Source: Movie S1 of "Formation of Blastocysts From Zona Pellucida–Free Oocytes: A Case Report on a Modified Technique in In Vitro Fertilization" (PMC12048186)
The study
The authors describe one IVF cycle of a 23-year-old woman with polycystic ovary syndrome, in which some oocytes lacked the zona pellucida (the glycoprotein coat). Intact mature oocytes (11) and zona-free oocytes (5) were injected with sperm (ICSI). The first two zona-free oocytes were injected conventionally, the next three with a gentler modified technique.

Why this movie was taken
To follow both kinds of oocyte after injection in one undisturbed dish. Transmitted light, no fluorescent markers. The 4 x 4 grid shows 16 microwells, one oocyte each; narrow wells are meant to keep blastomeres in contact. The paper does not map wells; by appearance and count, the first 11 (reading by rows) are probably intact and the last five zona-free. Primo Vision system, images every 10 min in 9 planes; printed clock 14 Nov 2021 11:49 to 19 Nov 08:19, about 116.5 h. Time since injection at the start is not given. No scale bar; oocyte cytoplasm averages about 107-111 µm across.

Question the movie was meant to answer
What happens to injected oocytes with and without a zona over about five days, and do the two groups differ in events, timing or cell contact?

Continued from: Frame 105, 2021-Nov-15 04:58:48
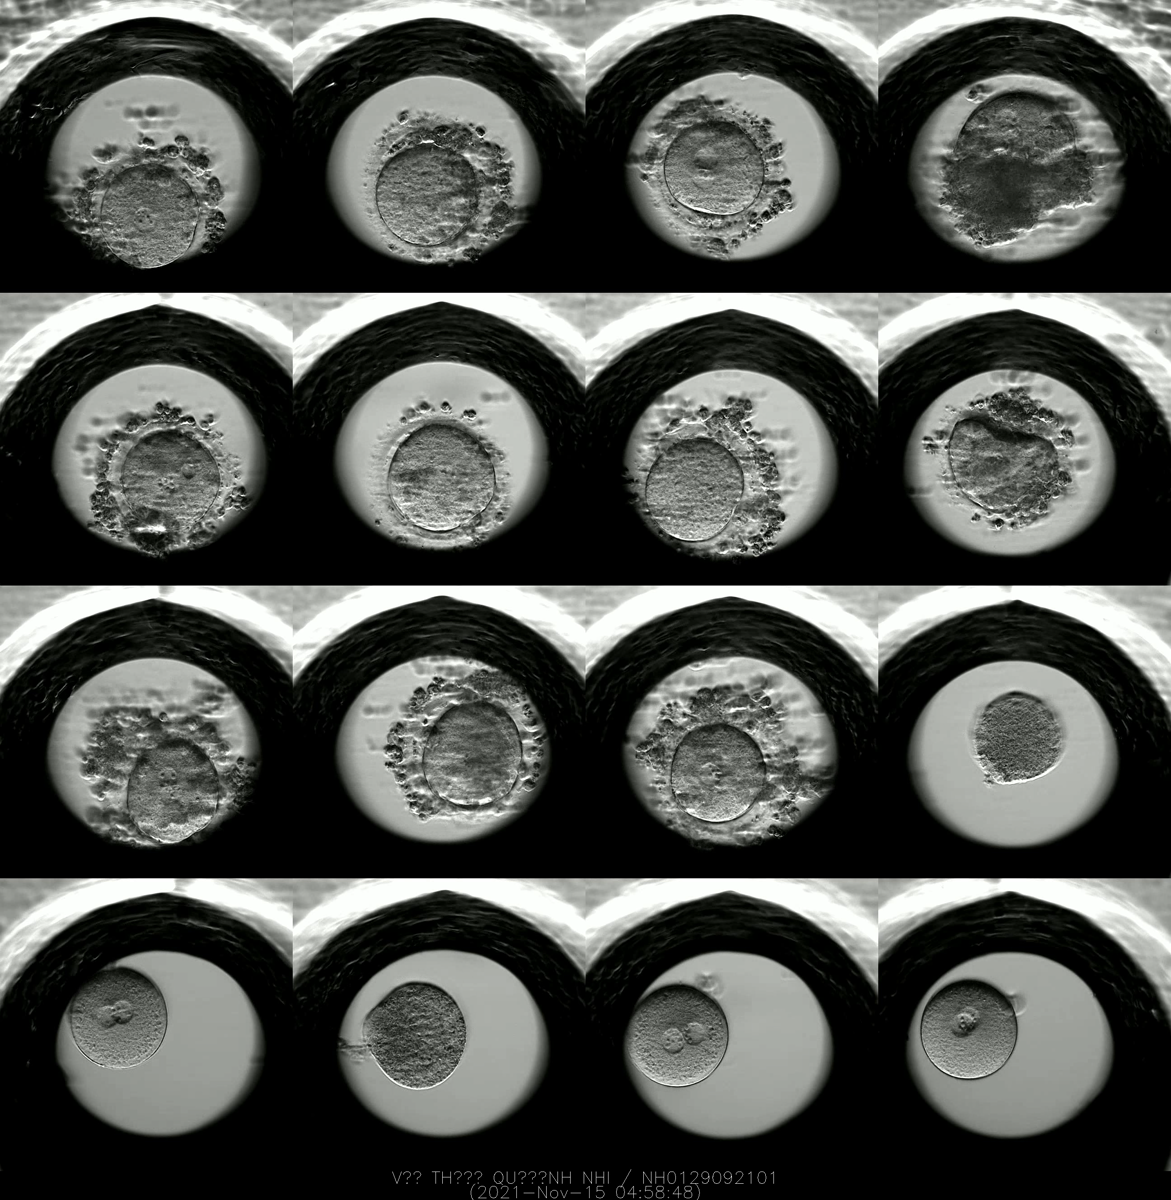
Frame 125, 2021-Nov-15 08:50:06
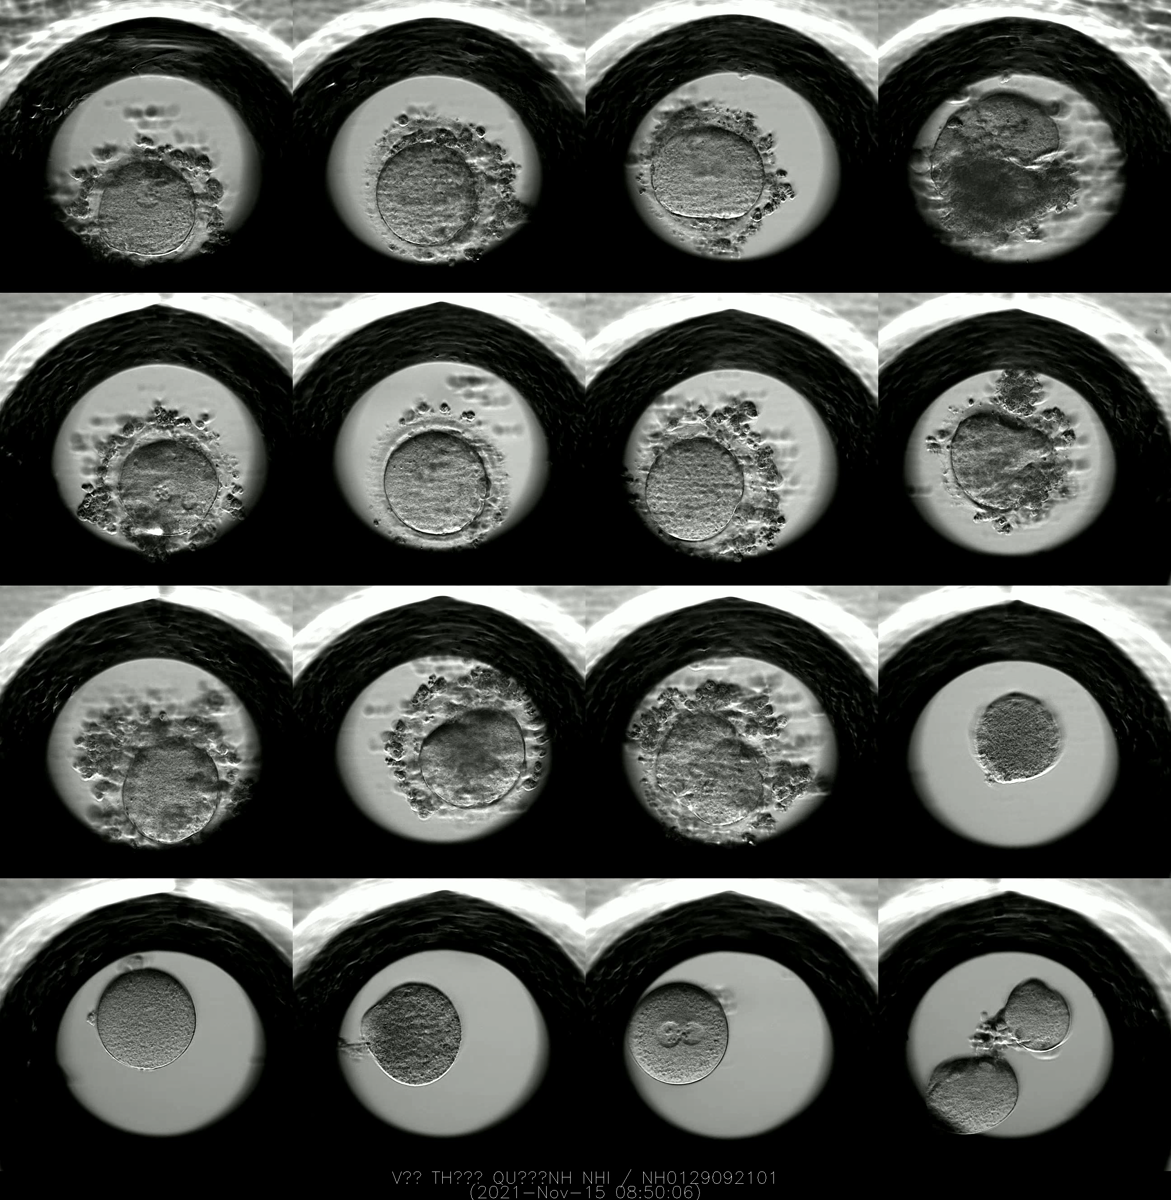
The fifth zona-free zygote has completed its first division, the first cleavage seen here. Its pronuclei are gone by about 06:09, so the earlier tight pair was probably near breakdown; the cell stays round for about two hours, presumably while its spindle assembles, then splits quickly between about 08:09 and 08:50. The furrow is off-centre, leaving one clearly smaller daughter, so the spindle was probably displaced. The two cells now lie apart, with small fragments and strands between them, probably cytoplasm pinched off by an unstable furrow cortex. With no zona, and with weak early adhesion, the daughters separate; this well, about twice as wide as the zygote, does not press them together at once.

The second zona-free zygote loses its pronuclei by about 07:10 and has probably entered mitosis, while the fourth keeps its pair closely apposed.

In the intact group, the pronucleus-like spots of the third and eleventh fade and both outlines become distorted, perhaps as cleavage begins, so the bare group is not clearly ahead. The eighth's fold partly relaxes, weakening my reading of membrane failure.

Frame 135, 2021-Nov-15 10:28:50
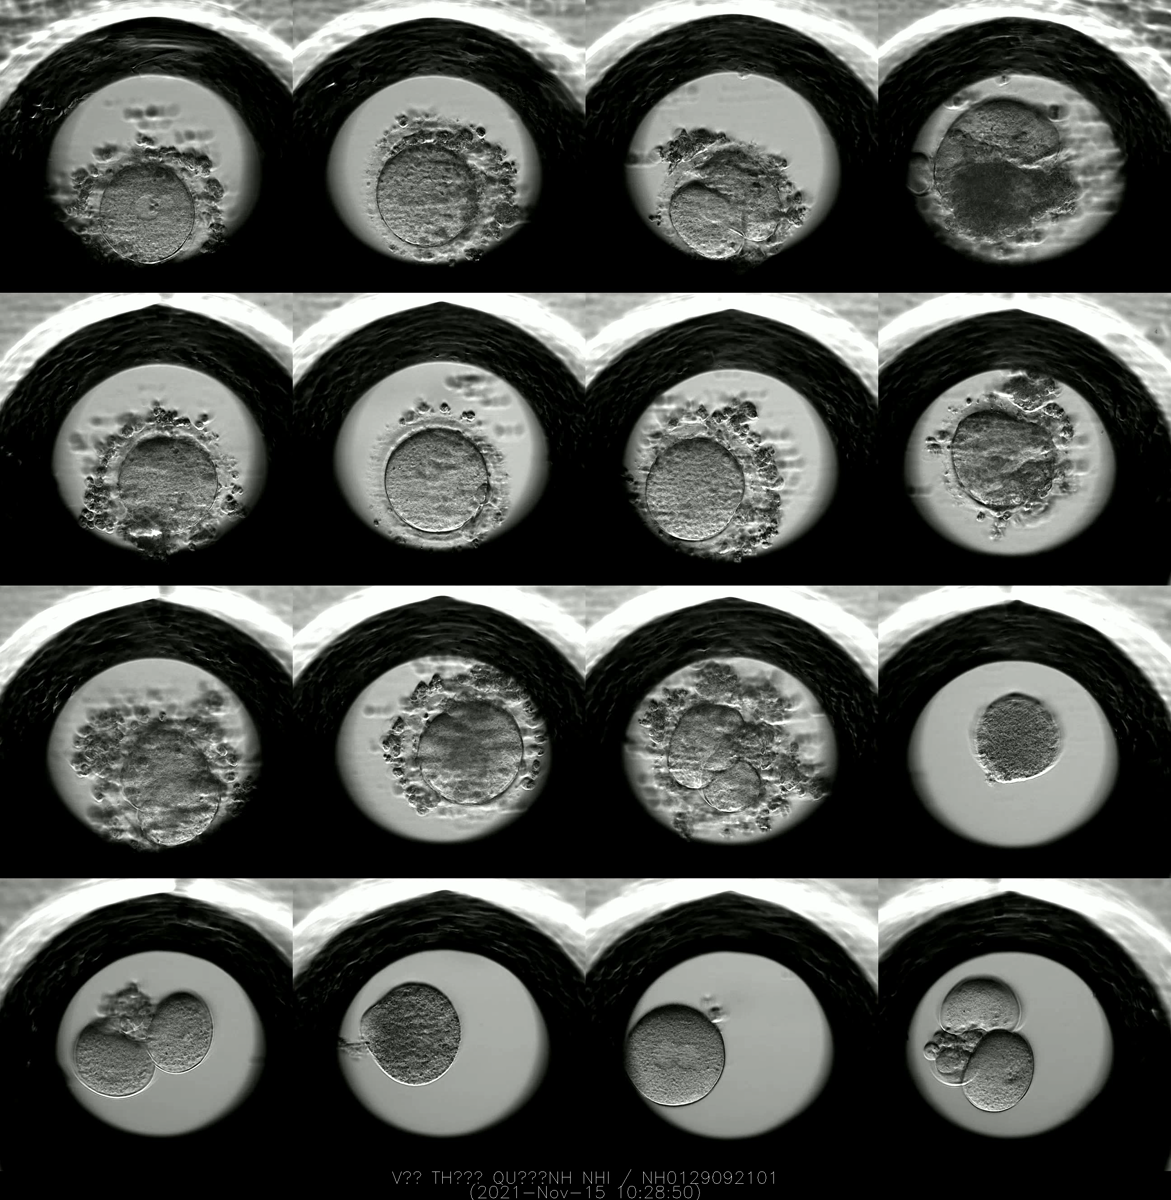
First cleavage is now under way in both groups. The second zona-free zygote stays round until about 09:08, is furrowed by 09:28 and is two similar-sized cells by 09:50, so its actomyosin ring closes some two hours or more after pronuclear loss, much as in the fifth. Its daughters too are first held apart, joined by a cluster of small fragments and strands at the cleavage site, and come back into contact by about 10:28. The fourth keeps its paired pronuclei through 10:08 and loses them by 10:28, probably entering mitosis as its nuclear envelopes break down.

The fifth's daughters have also come back together beside their fragments, so contact can be regained without a zona even in a well this wide. A residual bridge, sticky membranes or the curved well floor could have drawn them in; adhesion itself is unproven. Zona-enclosed human blastomeres also shift after first cleavage (PMC6521525), so some movement is intrinsic.

Among intact zygotes, the third furrows by 09:08 and the eleventh by 09:28, the latter with apparently unequal cells. Their timing overlaps the bare group's, suggesting that the zona does not set the first mitotic clock.

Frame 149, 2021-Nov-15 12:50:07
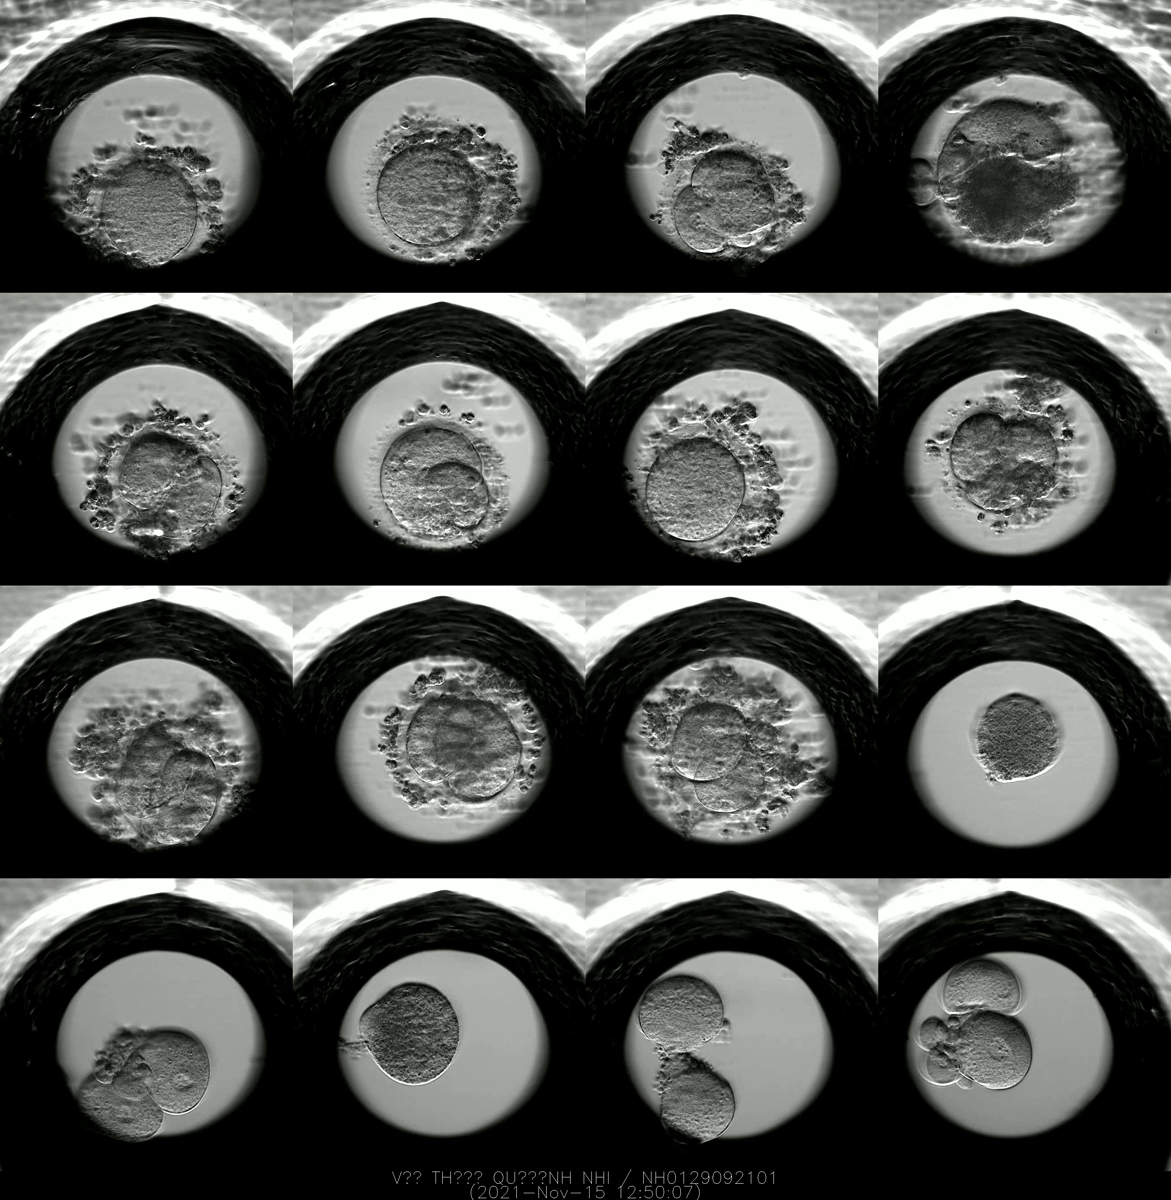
The fourth zona-free zygote completes first cleavage, so all three surviving bare zygotes have now divided. It stays round until about 12:08, elongates by 12:28 as its spindle probably lengthens, and is two cells by 12:50, again roughly two hours after pronuclear loss. Fragments collect between its daughters here too. Lack of support is not a sufficient explanation, because the fifth and sixth intact zygotes also shed clusters of fragments as they cleave; a fragile cortex common to this patient's oocytes is a plausible alternative.

The second and fifth have entered two-cell interphase: nuclei re-form as round, clear rings in their daughters. The second's daughters shift against the well wall and now overlap closely, probably pressed together by the wall rather than by mature adhesion.

Intact embryos follow the same schedule: the ninth is furrowed by 10:50, the sixth by 11:28, and the fifth by about 12:10, while the first loses its visible pronuclear ring by 11:28. The zona keeps daughters packed within one round outline. The eighth divides by 11:28, apparently straight into three lobes, further weakening my earlier membrane-failure reading. The second and seventh remain undivided.

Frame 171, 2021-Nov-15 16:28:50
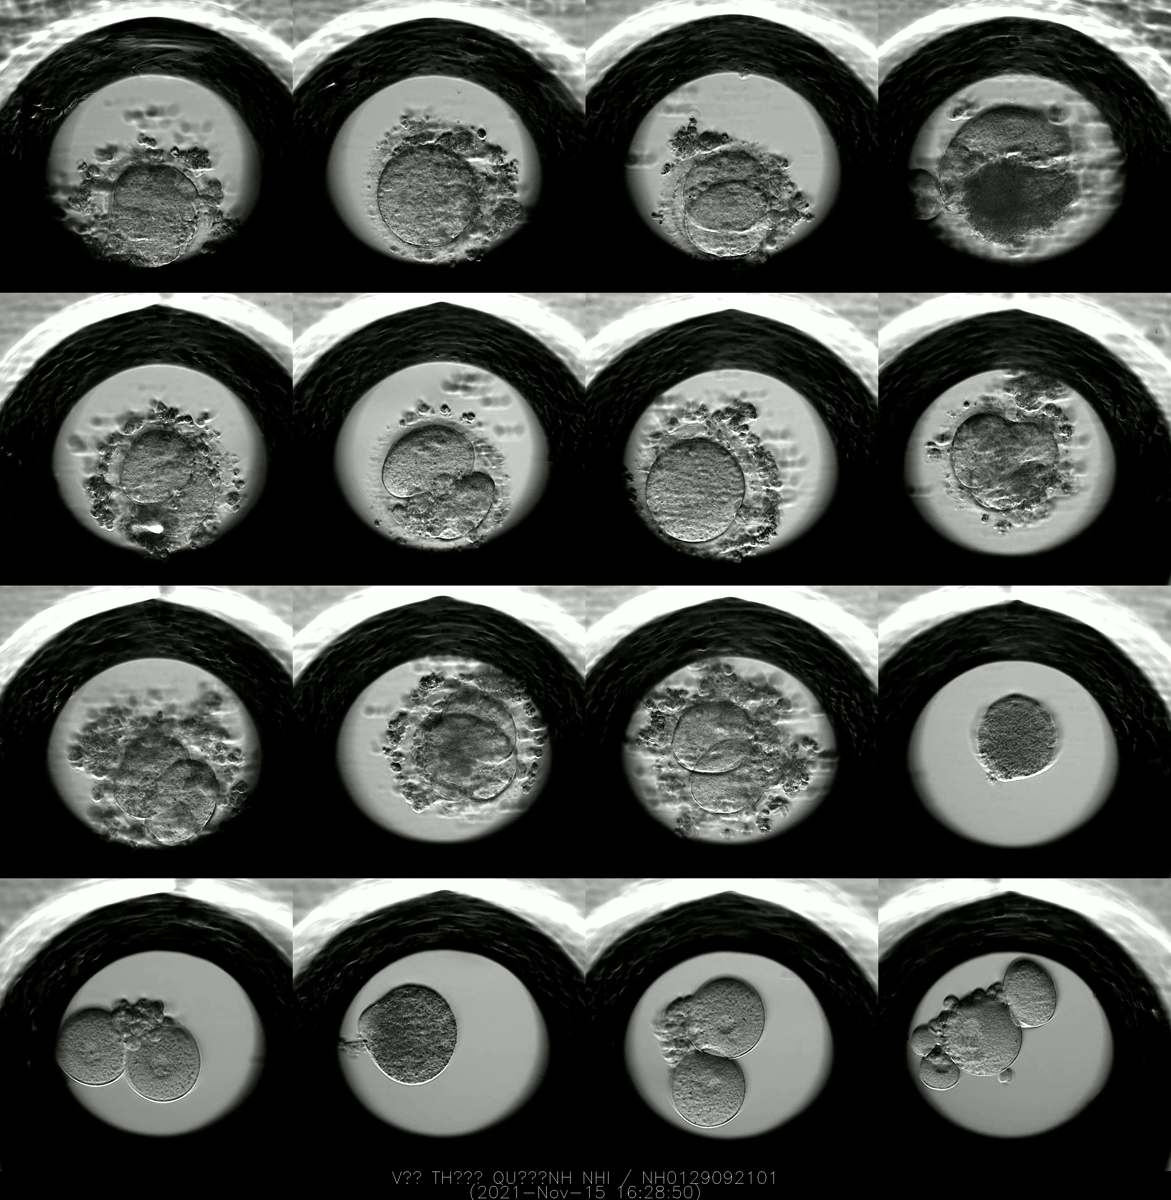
The dividing embryos are mostly in two-cell interphase, copying DNA for second cleavage; none of the three bare embryos has clearly divided again. The fourth zona-free embryo's daughters start apart, linked only by a string of fragments, then close up between about 14:08 and 15:28 and stay touching, with the fragments displaced to one side. The curved well wall, sticky membranes or a residual bridge could each have done this, so contact can recover without a zona, though tight adhesion is unproven.

The second's overlapping daughters roll into a side-by-side pair, and nuclei show in all three bare embryos. The fifth stays the most irregular: its smaller daughter swings around the larger one, keeping only a narrow contact, while fragments spread over the larger cell's surface.

Among intact embryos, the tenth becomes partitioned by about 14:08, probably by cleavage. The sixth's daughters become more distinct, but its zona keeps them packed. The first, some three hours after losing its pronuclei, changes shape from about 14:50: its surface folds and lobes appear around 15:30, probably a troubled first cleavage. The second and seventh remain undivided, probably from failed activation or arrest.

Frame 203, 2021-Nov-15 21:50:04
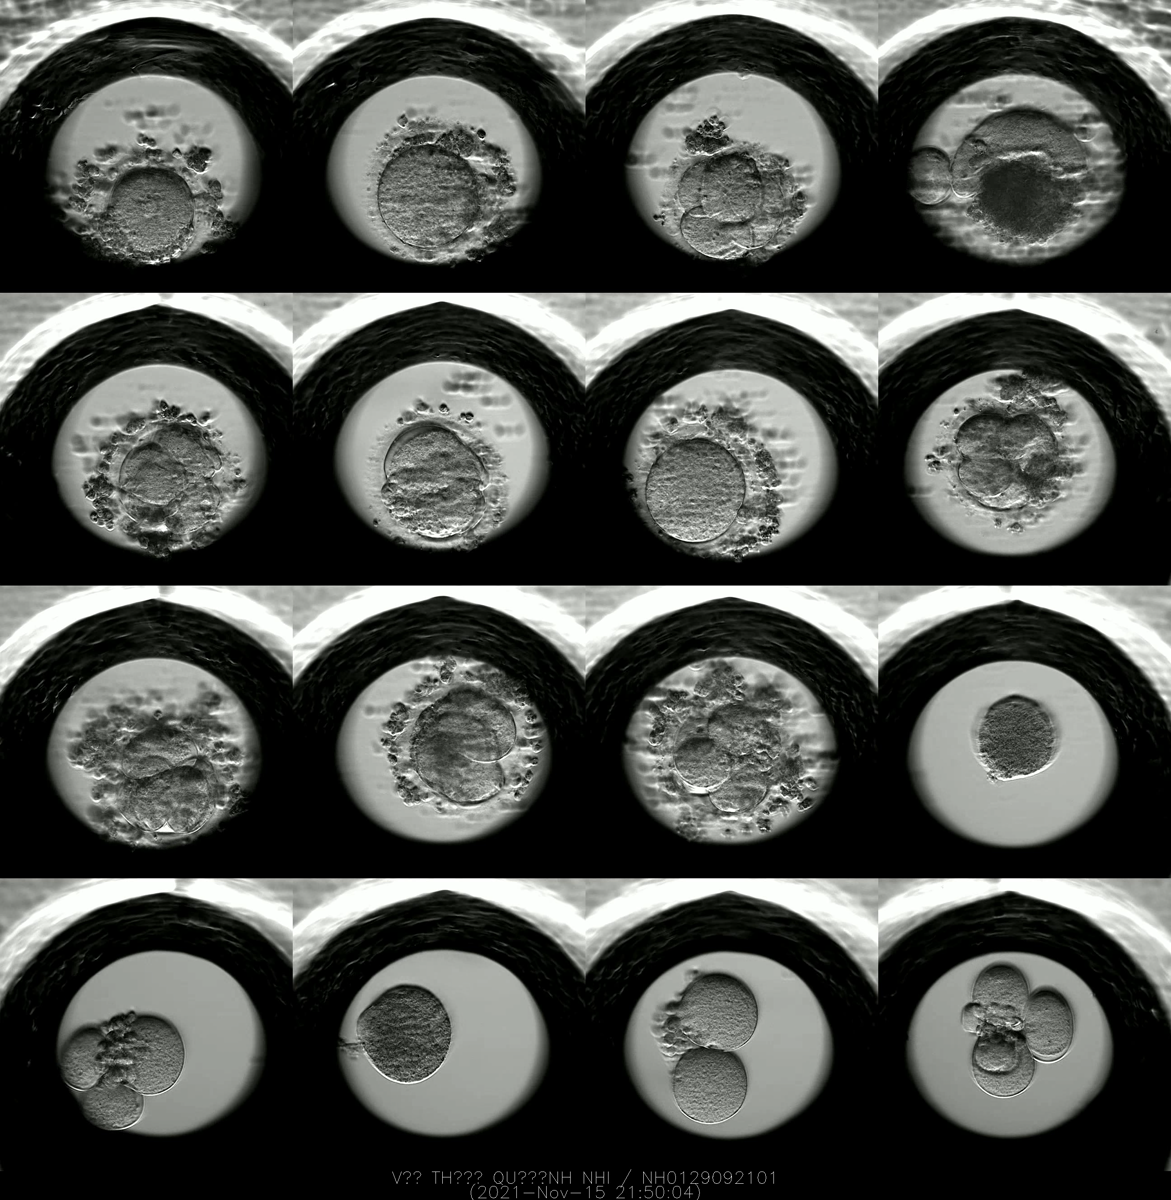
Second cleavage has begun in both groups. In the fifth zona-free embryo, the larger daughter loses its visible nucleus by about 17:30 and divides between about 17:50 and 18:28, while the smaller daughter stays whole beside it. The resulting three large cells then rearrange around the fragments, with a smaller cell or large fragment overlying one of them. In the second embryo both nuclei vanish by about 19:08, yet one daughter divides by 20:50 and the other has still not done so by 21:50, so that cell is probably delayed within mitosis. The fourth stays two-celled, but its nuclei disappear, one by about 21:10 and the other by 21:30-21:50, probably marking mitotic entry. Sister cells therefore do not stay in step. The fifth's renewed clustering shows that contacts can recover without a zona, although sticky membranes or the well floor may be responsible.

The eleventh intact embryo reaches about four cells by 18:50, followed by the third by 19:30; the fifth, sixth, eighth and ninth gain partitions, so timings overlap. The fourth intact embryo's smooth side body enlarges, perhaps cytoplasm herniating through the injection hole. The first stays irregular until about 17:30, then is again one rounded cell, slightly smaller, with a central nucleus-like spot. Its furrow has probably regressed, leaving some cytoplasm as fragments. The second and seventh remain undivided.

